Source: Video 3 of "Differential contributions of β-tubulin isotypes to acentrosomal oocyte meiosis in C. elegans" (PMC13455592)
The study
C. elegans oocytes build meiotic spindles without centrosomes, using two germline β-tubulin isotypes, TBB-1 and TBB-2. The authors use strains edited to make only one isotype, at normal total β-tubulin levels, and ask whether isotype composition matters for spindle assembly and function.

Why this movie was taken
It is one of three matching FRAP (fluorescence recovery after photobleaching) movies, of control, TBB-2-only and TBB-1-only spindles, made to assess tubulin turnover. This one shows a TBB-1-only, unarrested metaphase I spindle, filmed in utero in an immobilised adult worm. Green is GFP-tagged α-tubulin (GFP::TBA-2), marking microtubules; chromosomes are not shown. An elliptical region at the spindle centre (midzone) was bleached with a 473 nm laser after three pre-bleach frames. Spinning disk confocal, single panel, one image per second; the printed clock (min:sec) runs from 00:00 to 01:40. It is unsure exactly which clock time is the bleach. The spindle may drift during filming. Scale bar 5 µm.

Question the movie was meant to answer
How does GFP::tubulin fluorescence in the bleached midzone behave over time in a spindle containing only TBB-1?

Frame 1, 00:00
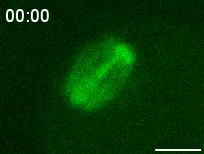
This oocyte has assembled a bipolar metaphase I spindle without centrosomes. In C. elegans oocytes, microtubules nucleate around the chromosomes, and motors and crosslinkers sort them into bundles and focus their ends into two poles. Work on these spindles describes many short, overlapping microtubules that exchange subunits quickly with the soluble tubulin pool, running alongside and around the bivalents. Here every β-tubulin is TBB-1, and GFP::TBA-2 reports the α-tubulin paired with it, both in polymer and in free dimers, which probably account for much of the faint haze in the cytoplasm.

The spindle is about 8 to 9 µm long and appears not yet bleached, since labelled microtubules continue through its centre. Tubulin is densest at the two poles, one compact and the other broader and more diffuse, perhaps because it is less focused or tilted out of the focal plane. A prominent bundle runs from the compact pole into the midzone, flanked by dimmer zones where chromosomes may exclude microtubules, though they are unlabelled.

Bleaching the midzone will darken tubulin there without removing it. Signal can return only as unbleached tubulin arrives, by subunit exchange and new polymerisation or by microtubules sliding or moving in, so its return will report turnover in a TBB-1-only lattice.

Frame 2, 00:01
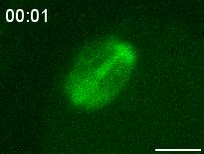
The spindle holds its metaphase architecture over this second: the two tubulin-dense poles, the central bundle and the dimmer zones beside it all keep their places, and the midzone is still unbleached. The dim zones look slightly better defined, but this is no more than a small focal shift or noise could produce.

An unchanged outline need not mean static microtubules. At steady state, TBB-1-containing dimers could be leaving and joining the polymer at equal rates, and uniformly labelled GFP::TBA-2 cannot reveal that balanced exchange. This is why the midzone must be bleached. What this frame does provide is a second baseline: the spindle is not visibly shortening, rotating or separating its poles, so a sudden midzone loss in the coming seconds could be attributed to the laser rather than to remodelling already under way.

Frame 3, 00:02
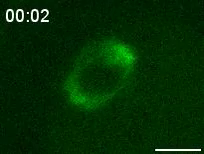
The laser has now bleached the midzone. Within one second, GFP::TBA-2 signal in an ellipse at the spindle centre, including the prominent bundle, falls close to the level of the cytoplasm. The microtubules are probably still there but dark: both poles hold their positions, the spindle keeps its length, and faint labelled microtubules still run along its sides outside the ellipse. Depolymerisation would be unlikely to clear such a sharply bounded patch this fast while leaving its surroundings in place.

Both poles, particularly the broader one, have also dimmed on their midzone-facing sides, probably through spillover of the laser, although bleached tubulin moving outward could contribute. Free dimers should diffuse across a region this size in about a second or a few, so the lasting darkness will mainly be bleached TBB-1 polymer. This is the starting point for recovery, with unbleached tubulin available in the poles, the flanks and the cytoplasm.

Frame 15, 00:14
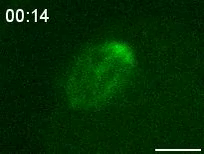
The TBB-1-only spindle is rapidly replacing its bleached tubulin. Within about 4 s GFP::TBA-2 returns as a diffuse haze across the ellipse, erasing its sharp edge, and by 12 to 14 s it resolves into bundles: one reaching from the brighter pole into the midzone and another along one side. The midzone as a whole is then back to about half its pre-bleach level, with the central bundle dimmer than that. Signal returning within spindle structures implies that unbleached dimers have been built into polymer, beyond simply diffusing in. Because the patch fills broadly rather than being swept from its edges, subunit exchange and new polymerisation probably dominate over sliding.

Meanwhile the poles diverge. The dimmer pole loses about half the signal the laser left it and ends darker than the midzone, whereas the brighter pole's outer cap keeps its peak intensity. That steady cap makes imaging bleach a poor explanation. Bleached polymer is probably moving into the dimmer pole or exchanging with tubulin there: bleach marks near the poles of control metaphase I spindles move poleward at about 8.5 µm/min (PMC8225387), enough to cover 1.5 to 2 µm in 12 s. A focal shift could add to it. Spindle length barely changes, so tubulin is replaced while the architecture persists.

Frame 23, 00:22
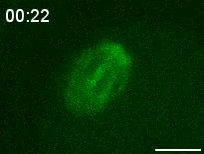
The midzone keeps incorporating unbleached GFP::TBA-2, and recovery now restores its bundles more than its haze. Over these 8 s the midzone rises from about half to nearly three-quarters of its pre-bleach level. The central bundle brightens and its labelled part lengthens by roughly 1 to 1.5 µm, past the spindle centre toward the dimmer pole, while a side bundle also strengthens. The dim channels between them sharpen again, probably where bivalents exclude microtubules.

The lengthening could suggest labelled microtubules sliding in from the brighter pole. However, the central bundle is often brighter in mid-spindle than nearer that pole, and the side bundle gains signal along its length, so local exchange and new growth fit better. Beyond the spindle centre, poleward movement could also carry freshly labelled polymer on toward the dimmer pole.

The brighter pole now loses about a quarter of its peak signal, mostly after 00:16 and so later than the dimmer pole did, while the dimmer pole begins to refill. Imaging bleach would not brighten the midzone and one pole while dimming the other, so bleached polymer is probably reaching the brighter pole, by exchange or poleward movement, although a focal shift could contribute. Both poles persist, with little change in spindle length.

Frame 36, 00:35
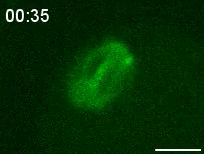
The bleached midzone has now regained most of its microtubule pattern, reaching about four-fifths of its pre-bleach level by 00:26 and then holding there. The central bundle brightens, mostly in the first 4 s, and becomes continuous, linking the brighter pole's region with the dimmer half of the spindle, so that it stands among the brightest structures. Its signal rises along its length without a labelled front advancing from a pole, again favouring exchange and new growth within TBB-1 bundles over sliding.

The poles change too. The dimmer pole refills steadily, from under half to nearly 60% of its pre-bleach level, so unbleached dimers keep entering the spindle while the midzone pauses. The brighter pole stops fading, and its broad cap gives way to a small focus at one corner, apparent from about 26 s and sharpest now. Microtubule ends may be gathering there. However, the side bundle fades over the same period and the central bundle tilts by several degrees, so a slight roll or focal shift is probably contributing. Bipolarity persists, and any shortening is too small to separate from tilt.

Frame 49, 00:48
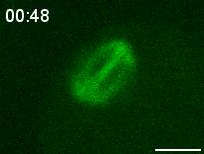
The TBB-1-only spindle has largely rebuilt its labelled microtubule pattern, and the central bundle now runs as a straight, continuous track from the brighter pole to the edge of the opposite one. GFP::TBA-2 fills in most clearly where this bundle meets the brighter pole, while the second pole also strengthens. Midzone and poles brightening together fits continued incorporation of unbleached dimers from the cytoplasm, since redistribution within the spindle would tend to dim one region as another gained. Compaction or better focus could add to it.

The dim channel on the far side of the central bundle sharpens too, with labelled polymer along its outer edge, as expected if microtubules are packing around bivalents. The corner focus persists until about 46 s, then blends into a broader polar band, so it was probably not the start of steady pole focusing.

The spindle shortens by a further 0.3 µm or so over this interval, to a little over 7.5 µm. The decline is gradual, so slight tilt could explain it, and the poles show no sign of anaphase remodelling.

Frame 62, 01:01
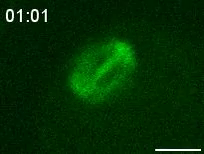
Microtubule turnover probably continues, but over these 13 s the TBB-1-only midzone gains little more GFP::TBA-2. It stands at about 85% of its pre-bleach level, and the central bundle stays among the brightest structures without clearly intensifying. Once most dimers entering and leaving are labelled, exchange becomes hard to see. But the midzone is still short of its starting level, so this may be a slow stretch of recovery rather than its end.

What changes now is mainly how polymer is arranged. From about 57 s the brighter pole gathers into a denser, more compact mass, while the opposite pole's signal shifts toward one side. Motors and crosslinkers may be drawing microtubule ends together. However, the central bundle also swings by several degrees, and one flanking channel blurs as the other sharpens, so the spindle is probably rolling or tilting and bringing different bundles into focus. The earlier corner focus was transient, so this compaction needs to persist before it counts as pole focusing.

Spindle length holds at about 7.5 to 8 µm and bipolarity persists, with no further clear shortening and no sign of anaphase.

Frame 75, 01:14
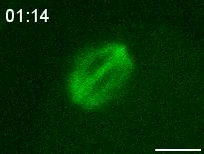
The TBB-1-only spindle is still taking in labelled tubulin, although its central bundle no longer shows it. The bundle gains no clear GFP::TBA-2 over these 13 s and even looks thinner, while still running unbroken toward the opposite pole. The broader midzone around it rises to about 90% of its pre-bleach level and the opposite pole gains roughly a sixth, so signal in the spindle as a whole grows by close to a tenth. Slow incorporation from the cytoplasm would do this; better focus could contribute.

The spindle now shows its metaphase layout more completely. Both dim channels are distinct, each between the central bundle and an outer layer of microtubules, consistent with polymer surrounding unlabelled bivalents. The second channel emerges gradually, clearest by 01:12 to 01:14, while the central bundle turns several degrees, so rolling or tilting probably exposes existing bundles rather than new ones forming.

The brighter pole's compact mass spreads into a band by about 01:08 and then gathers at one corner, so the earlier compaction was not sustained pole focusing. The whole spindle also drifts about 0.5 µm along its axis toward the broader pole, mostly between 01:05 and 01:11. Length stays near 7.5 to 8 µm, with no sign of anaphase.

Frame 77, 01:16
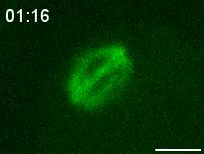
The TBB-1-only spindle holds its metaphase layout over these 2 s, with both poles, the central bundle and the two bivalent-sized channels keeping their places. The central bundle looks a little broader and brighter at mid-spindle, so the thinning noted at 01:14 was probably a brief change of focus rather than loss of microtubules. The outer microtubule layers also stand out slightly better around both channels, but changes this small and this fast are within focal shift and noise, and do not show new GFP::TBA-2 incorporation.

About 74 s after the bleach the midzone stands near 90% of its starting level, so most dimers entering and leaving its polymer are probably labelled and much of the continuing exchange leaves little trace. The channels' persistence supports their being real gaps between bundles, probably occupied by bivalents, though the chromosomes remain unlabelled; in fixed C. elegans oocyte spindles, microtubule bundles run along the sides of the chromosomes (PMC4481507). Neither spindle length nor pole structure suggests anaphase.

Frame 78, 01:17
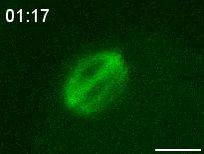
The oocyte lurches and carries its TBB-1-only spindle with it. In one second the spindle moves about 0.8 µm along its own axis, broader pole leading, with both poles, the central bundle and both channels moving together. The faint edge of the oocyte, just outside the spindle, shifts in the same direction by a similar distance. Movement of the worm or of the oocyte within it is therefore the likeliest cause, ahead of cytoplasm streaming past a stationary cortex or motors moving the spindle. The spindle travels without visibly bending or splitting, though a uniform shift would put little stress on its crosslinked microtubules. It lies roughly parallel to the nearby cortex, as metaphase I spindles do before they rotate for anaphase.

The central bundle now looks broader and merges more evenly with the dimmer pole, whose signal is denser at one corner. Because this coincides with the jump, a different focal plane is the likeliest cause, and a one-second gain cannot be counted as new GFP::TBA-2 incorporation. Any measurement of midzone recovery must follow the moving spindle. Length is about unchanged, with no sign of anaphase.

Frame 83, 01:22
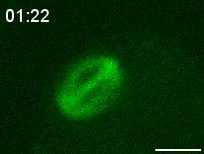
The TBB-1-only spindle keeps travelling as a unit along its own axis, with the broader, more diffuse pole leading. It covers about 0.7 µm over these 5 s, nearly half of it in the first second, so this is the previous jump dying away. Both poles, the central bundle and both channels move together, and the oocyte's faint edge is displaced too, again fitting movement of the oocyte or worm, although cytoplasmic flow could add a little. In other work, the spindle shortens and then rotates once the anaphase-promoting complex is active (PMC13692239); here neither its length, about 7.5 to 8 µm, nor its tilt visibly changes.

GFP::TBA-2 at the leading pole spreads from one dense corner into a broad, diffuse mass by about 01:20, and the central bundle then looks narrower and straighter. So the dense corner and broad bundle at 01:17 were transient, probably products of focus. The bundle remains continuous through the bleached region, and the midzone, now about 95% of its pre-bleach level, has nearly completed its recovery.

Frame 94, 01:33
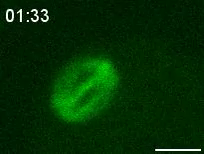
The TBB-1-only spindle keeps its metaphase organisation while a different part of its microtubule array comes into view. The channel on one side of the central bundle deepens steadily from about 01:26, and the microtubule layer outside it becomes a distinct bundle reaching the broader pole. The opposite channel and its outer layer grow fainter. These opposite changes suggest a slight roll or focal shift more than new assembly, although bundles could also be rearranging around a bivalent.

GFP::TBA-2 signal at the brighter pole weakens toward the level of the central bundle, mostly after 01:29. Tubulin exchange may contribute, but changing focus and imaging bleach could too. The central bundle stays continuous through the bleached midzone, which holds at about 95% of its pre-bleach level over these 11 s without clear gain.

The drift noted at 01:22 nearly stops until about 01:29, then resumes toward the broader pole, moving the spindle roughly 0.5 µm. This stop-and-go motion fits passive carriage. Length remains about 7.5 to 8 µm, with no sign of anaphase.

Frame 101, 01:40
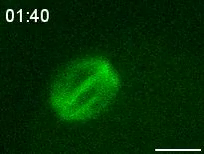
The TBB-1-only spindle ends the movie as a bipolar metaphase array, with its bleached midzone again filled by labelled microtubules. The central bundle runs straight and continuous between the poles. Its intensity flickers from second to second, so its brighter look at 01:40 alone means little, but the midzone as a whole is now close to its pre-bleach level, and so is total GFP::TBA-2 signal in the spindle. The laser had removed about half of that total, so labelled dimers must have entered from the cytoplasm; redistribution within the spindle could not restore it, though focus may exaggerate the gain.

The view of the flanks partly reverses: the channel that was fading at 01:33 widens, with an outer arc of microtubules around it, while the opposite outer layer dims toward the brighter pole. This supports a small roll or focal shift over lasting bundle rearrangement. The brighter pole also becomes a flatter band, without clear focusing. Drift nearly stops, length stays near 7.5 to 8 µm, and anaphase does not begin.

Over about 98 s, the midzone regained about four-fifths of its signal within the first 25 s and most of the rest slowly afterwards, implying rapid tubulin exchange within a persistent spindle. Whether TBB-1 alone speeds or slows turnover requires normalised comparison with the control and TBB-2-only spindles.

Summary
This oocyte maintains a bipolar metaphase I spindle without centrosomes while its TBB-1 microtubules exchange subunits. At 00:00–00:01, GFP::TBA-2 marks two dense poles joined by a central bundle, flanked by dim channels probably occupied by unlabelled bivalents. At 00:02 the laser darkens the midzone and the poles' inner sides, removing about half the spindle's signal, while the spindle keeps its shape, so the bleached polymer probably remains in place. Signal returns as haze within about 4 s and as bundles by 00:14. The midzone reaches about four-fifths of its pre-bleach level by 00:26, pauses, then climbs slowly to nearly its starting level by 01:40. No labelled front advances from a pole. Instead the centre recovers first while the dimmer pole darkens until 00:14 and the brighter one until about 00:22; both then refill. Because the whole spindle regains its signal, labelled dimers must come largely from the cytoplasm. From 01:17 the spindle moves along its axis in stops and starts; its largest jump matches a shift of the oocyte's edge. Rolling or focal shifts change which bundles are visible, and the central bundle swings by about 20° between 00:31 and 01:31. Apart from shortening from about 8.4 to 7.5 µm, mostly in the first minute, the architecture persists without anaphase.

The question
GFP::tubulin in the bleached midzone recovers quickly and almost completely. It falls near cytoplasmic level at 00:02, shows diffuse return by about 00:06, reaches half its pre-bleach level by about 00:15 and four-fifths by 00:26, then rises slowly from about 85% at 01:01 to nearly 100% at 01:40, without a clear plateau. Tubulin in this TBB-1-only spindle therefore turns over within tens of seconds, with no obvious large immobile fraction. Measured the same way in the matched movies, the midzone takes about 7 s (control), 8 s (TBB-2-only) and 10 s (this spindle) to regain half of what it has recovered by one minute. With one spindle each, and different bleached areas and focus, this does not show that TBB-1 slows turnover. In control metaphase I spindles, narrower bleached stripes recover with a half-time of 4.9 ± 3.4 s (PMC8225387). Drift, rolling, focal change and imaging bleach limit any half-time or mobile fraction from this movie.

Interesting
1. The poles darken after the bleach while the centre recovers, the dimmer pole first and the brighter one later, and their peak signals later return to near pre-bleach levels. Bleached polymer may be carried poleward, as seen at about 8.5 µm/min in control metaphase I spindles (PMC8225387), and the matched control movie shows a similar pole loss. Confidence is moderate, because exchange and focus also contribute. Bleaching a narrow bar or photoactivating tubulin, with z-stacks, would separate exchange from flux.

2. Recovery seems to have a fast phase of about 25 s and a slow one that is still rising at 01:40, in poles and midzone alike, while the cytoplasm dims slightly. Fast exchange may first mix tubulin within and near the spindle, with bleached dimers then leaving slowly into the cytoplasm. The fenestrated endoplasmic reticulum around these spindles (PMC12495482) might slow that step. Confidence is low, since a drift into better focus would look similar. Comparing half-spindle with whole-spindle bleaching in z-stacks would test it.

3. The central bundle returns within about 10° of its original path after most of its label has been replaced. Crosslinkers or chromosomes may hold a template while subunits exchange. Confidence is moderate that a bundle persists there, low on the cause, because rolling could bring a neighbour into view. Co-imaging chromosomes and bleaching after acute loss of the bundling kinesins KLP-15/16 (PMC5614648) would test this, allowing for altered assembly.

